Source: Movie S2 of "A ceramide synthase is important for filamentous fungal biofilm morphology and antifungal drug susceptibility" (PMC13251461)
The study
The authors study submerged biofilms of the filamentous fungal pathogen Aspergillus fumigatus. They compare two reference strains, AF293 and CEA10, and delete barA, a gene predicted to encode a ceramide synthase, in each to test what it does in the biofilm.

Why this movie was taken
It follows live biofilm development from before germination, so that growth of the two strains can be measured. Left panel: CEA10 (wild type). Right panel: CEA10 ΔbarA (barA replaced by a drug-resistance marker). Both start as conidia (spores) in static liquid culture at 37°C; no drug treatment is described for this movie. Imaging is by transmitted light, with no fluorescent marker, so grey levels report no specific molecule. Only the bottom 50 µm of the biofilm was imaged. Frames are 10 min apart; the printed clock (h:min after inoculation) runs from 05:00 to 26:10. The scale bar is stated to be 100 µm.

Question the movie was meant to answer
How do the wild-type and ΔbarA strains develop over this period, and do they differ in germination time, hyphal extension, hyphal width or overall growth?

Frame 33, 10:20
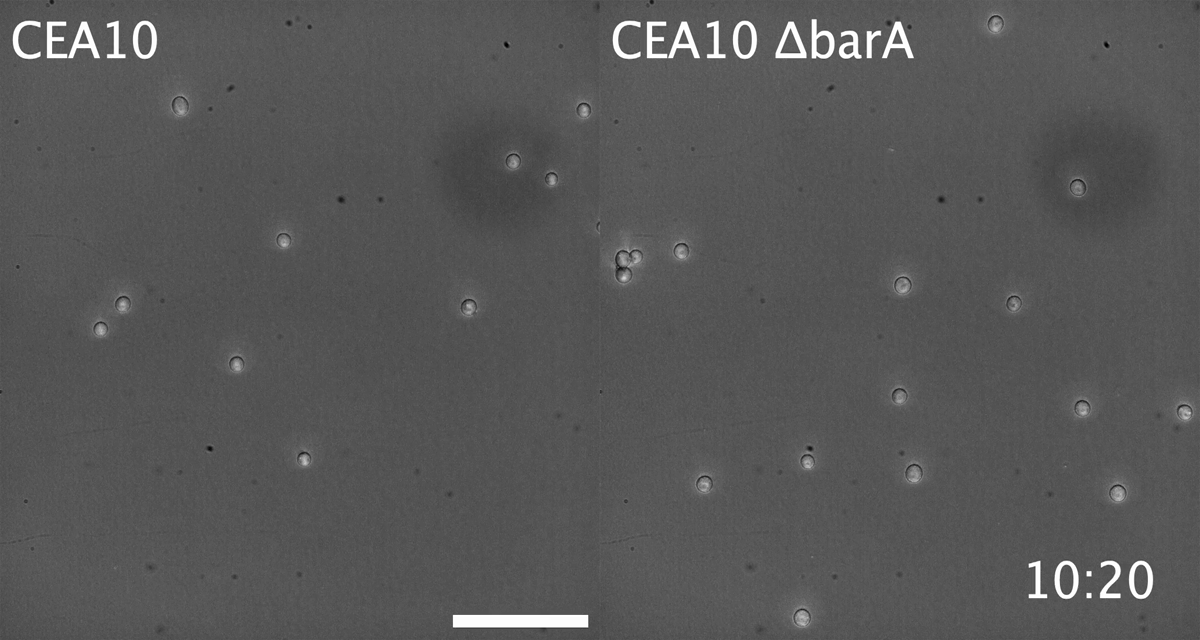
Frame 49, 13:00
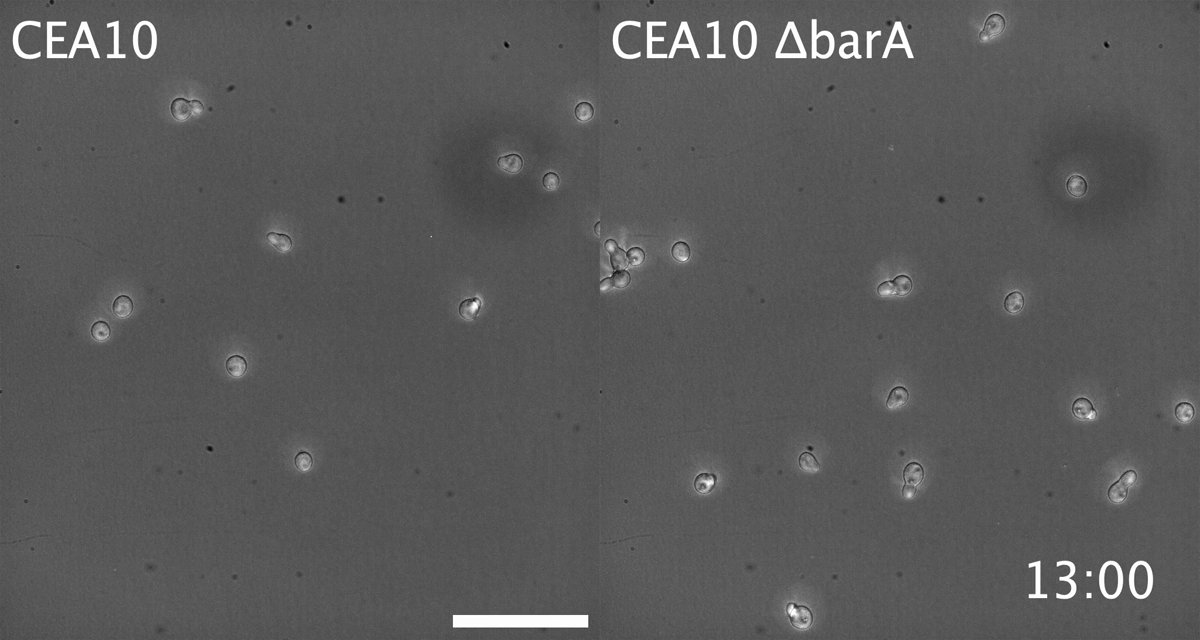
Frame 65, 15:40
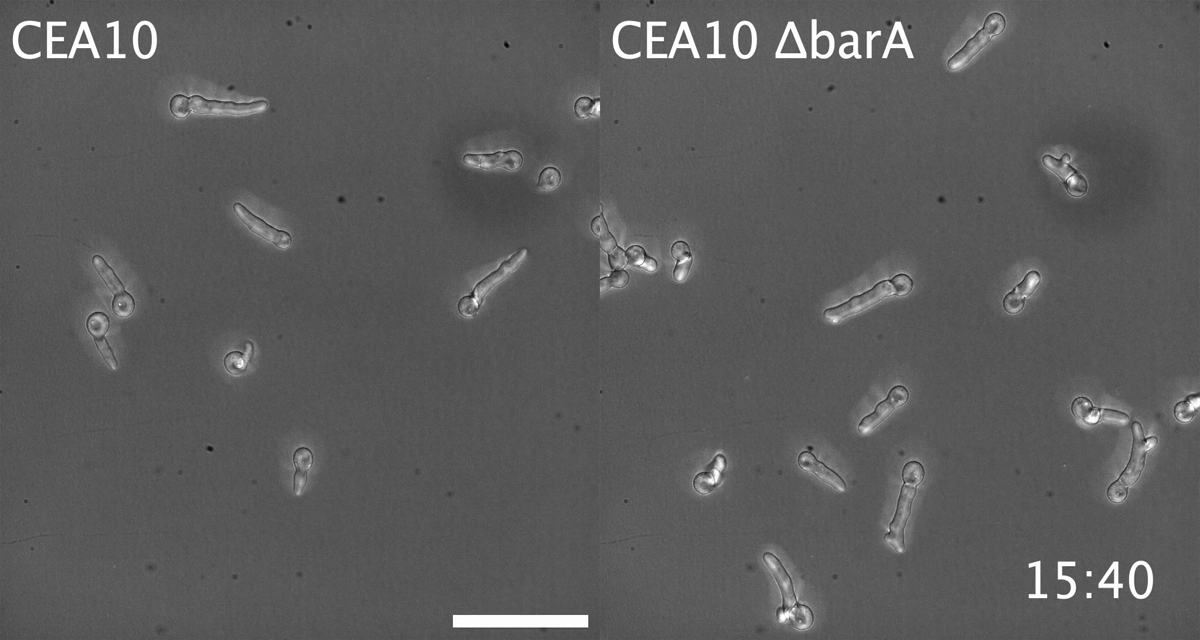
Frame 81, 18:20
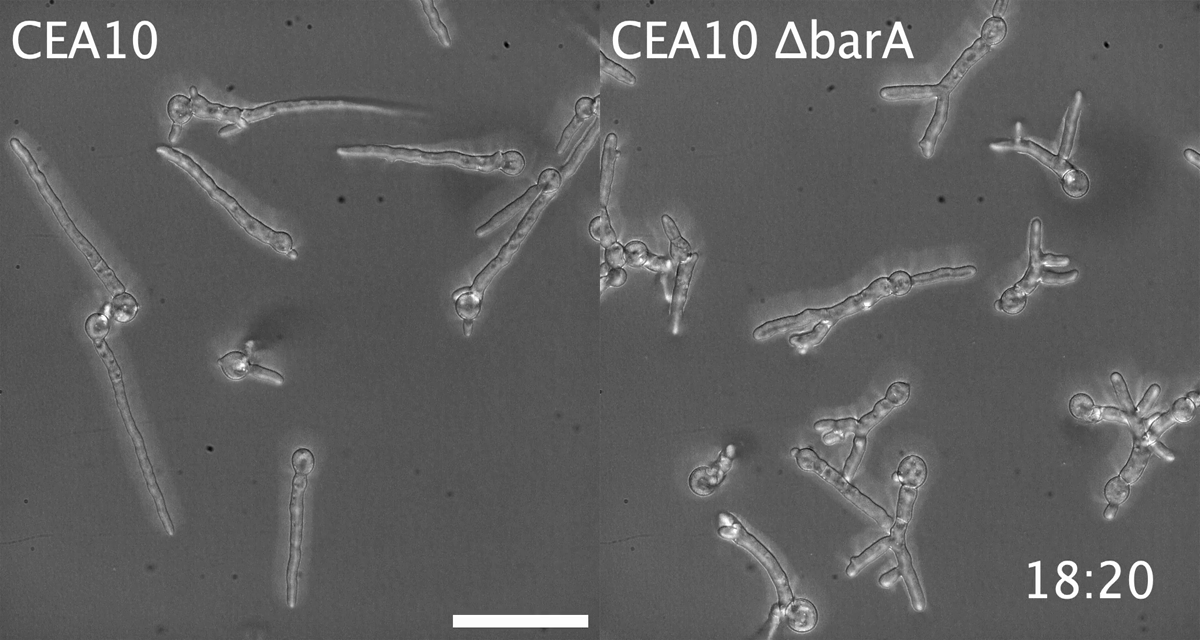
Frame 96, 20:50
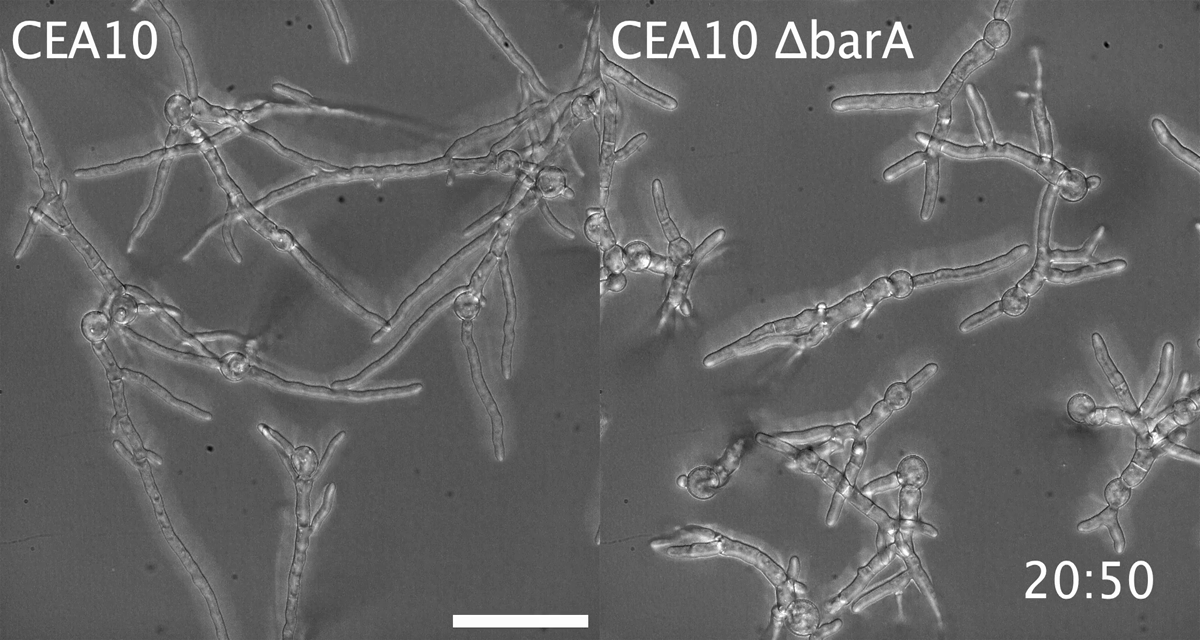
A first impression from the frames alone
The second germ tube follows the first by a similar interval, and usually at the opposite pole, although the first apex is splitting. SEEN: in the sampled frames the first bulge and second tube appear at about 11:30 and by 16:20, by 12:10 and 17:40, by 12:50 and 18:10, by 12:50 and 18:20-18:50, and about 13:20 and 18:20-18:50. The intervals are all roughly 5-6 h, give or take the frame spacing. In four of five cells the second tube leaves roughly opposite the first. The exception is the most swollen conidium, whose second tube is a broad stub near the first neck. Several wild-type conidia also add tubes at about 18:20-18:50 after germinating near 13:00, and a late wild-type cell (about 15:10) does so between 20:00 and 20:40; one wild-type cell with a vertical tube branches sooner and does not fit. INFERENCE: the choice of a bipolar second site and its timing, perhaps set by nuclear division or septation, may be intact without BarA, so the defect would lie in keeping one apex focused rather than in cell-wide polarity. The notes do not describe this regularity.

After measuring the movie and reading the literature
Mutant spores usually send second tubes oppositely
In 14 of 18 fungal spores lacking the ceramide synthase gene barA, the second tube came out roughly opposite the first; the delay between them was regular in one mutant strain (seven spores) but ran from two to seven hours in the other (eleven spores).

A germinating Aspergillus conidium first sends out one tube and later often a second. The first reader noticed that in ΔbarA, where the first tip tends to split, the second tube appeared some 5-6 h later at the opposite pole, and suggested that BarA keeps one apex focused but is not needed to choose a second site or its timing.

What could not be tested comes first. Transmitted light shows no nuclei and no reliable septa, the movies contain no reconstituted strain, and scoring was unblinded. The comparison that 'intact' requires, with wild type, was made and did not support it: 13 wild-type conidia showed no fixed interval (slopes 0.04 and 0.07) and only 6 had the second tube at 120° or more from the first.

The mutant's direction holds. I followed scorable conidia at 10-min resolution. In CEA10 ΔbarA 9 of 11, and in AF293 ΔbarA 5 of 7, second tubes left at 120° or more. The first is more than random placement outside the neck would give (p = 0.006); the second alone is not (p = 0.10). The swollen exception is real, and another cell makes a neck-side bulge after 2 h.

The timing depends on strain. In this movie the five readable cells give 4.3-6.0 h, but all 11 run from 2 to 7.2 h, a twelfth had no visible second tube after 13 h, and second-tube time does not significantly follow germination (p = 0.29). In Movie S1 all seven AF293 ΔbarA conidia took 4.6-5.8 h, and second-tube time rose almost one for one with germination time (slope 0.92, p = 0.0006).

The best reading is that ordinary bipolar germination can still occur without BarA: 14 of 18 conidia. This fits the source paper's account of failed polarity maintenance and the nearest study I opened, Fusarium Bar1, where germination and nuclear duplication look normal while the tip axis is lost. What sets the delay is unknown: a neck cross-line precedes the second tube in some cells and is not seen in others.

The paper's Fig S5, the figure quantifying this experiment, plots first germination, extension, width and volume growth; I found no second-tube measure. What remains new is a small set of angles and delays. A more rigid repolarisation in the mutant is suggested by AF293 spread (p = 0.016, post hoc), but not by CEA10 spread (SD 92 vs 81 min) or by angle (p = 0.12). It needs blinded scoring of more cells, the reconstituted strain, and nuclear and septum markers.

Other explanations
1. Free-surface placement: the tube simply emerges away from the neck. For: random emergence outside a 30° neck zone would give 40% at ≥120°; AF293 ΔbarA alone (5/7) does not exclude it. Against: 9/11 in CEA10 ΔbarA, p 0.006. Likelihood 0.2.
2. Absolute clock or culture trigger (nutrients, oxygen). For: wild-type second-tube times are unrelated to germination time in both strains (n=7 and 6), and CEA10 ΔbarA alone does not exclude it. Against: AF293 ΔbarA slope 0.92. Likelihood 0.4 in wild type, 0.2 in mutants.
3. Septation at the neck frees the conidium to repolarise. For: a cross-line at the neck precedes the second tube in several cells (910, 1112, top, halo, AF293 m1035 and m928). Against: none seen in cells mid and 893; transmitted light may miss septa. Untested; no better than 0.4.
4. Selection of five readable cells. Accounts for much of the apparent tightness in CEA10; does not account for AF293 ΔbarA. Likelihood 0.7 for the CEA10 timing.
5. Imaging and scoring bias: two-dimensional angles, unseen neck-side or out-of-plane tubes, unblinded scoring. Could raise the opposite count; not excluded, 0.2.

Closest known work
Nearest opened: PMC3084840, Bar1 in Fusarium graminearum. Same: ΔBAR1 germinates and duplicates nuclei normally, but the tip axis is not maintained and germ tubes are wider; it also summarises that A. nidulans barA deletion gives a hyphal polarity defect. Differs: no second-tube interval or angle in the passages read. Left as new: only the counts of second-tube angle and delay in A. fumigatus ΔbarA.
PMC3596290 (opened), A. nidulans lkhA: counts bipolar and multipolar germlings, so bipolar germination is a known pattern; different gene, no timing in the passages read.
PMC7711769 (opened; search terms gave no match): A. fumigatus rsrA, polarity establishment.
PMC3653863 (abstract only): septins limit germ-tube emergence sites in Neurospora.
PMC7825634 (abstract only): asynchronous germination in A. fumigatus.
From memory, not opened: classic Aspergillus work linking a second, opposite germ tube to nuclear division and septation.

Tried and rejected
A tight 5-6 h interval as a rule in CEA10 ΔbarA (11 cells plus one censored). An interval rule shared with wild type (slopes near zero, n=7 and 6). A mutant/wild-type difference in angle (p 0.12-0.13) or in interval length (p 0.34). A visible neck septum as a constant prerequisite. Opposite placement as a demonstrated property of these wild types (6 of 13 at ≥120°; two further cells at 119°). Movie S4 as a replicate. Wild-type cells 122up and 98low and the clumped AF293 cells were left out as ambiguous; AF293 ΔbarA cell 795 (96°) was kept although its second site is unclear. Edge cells were scored where possible.

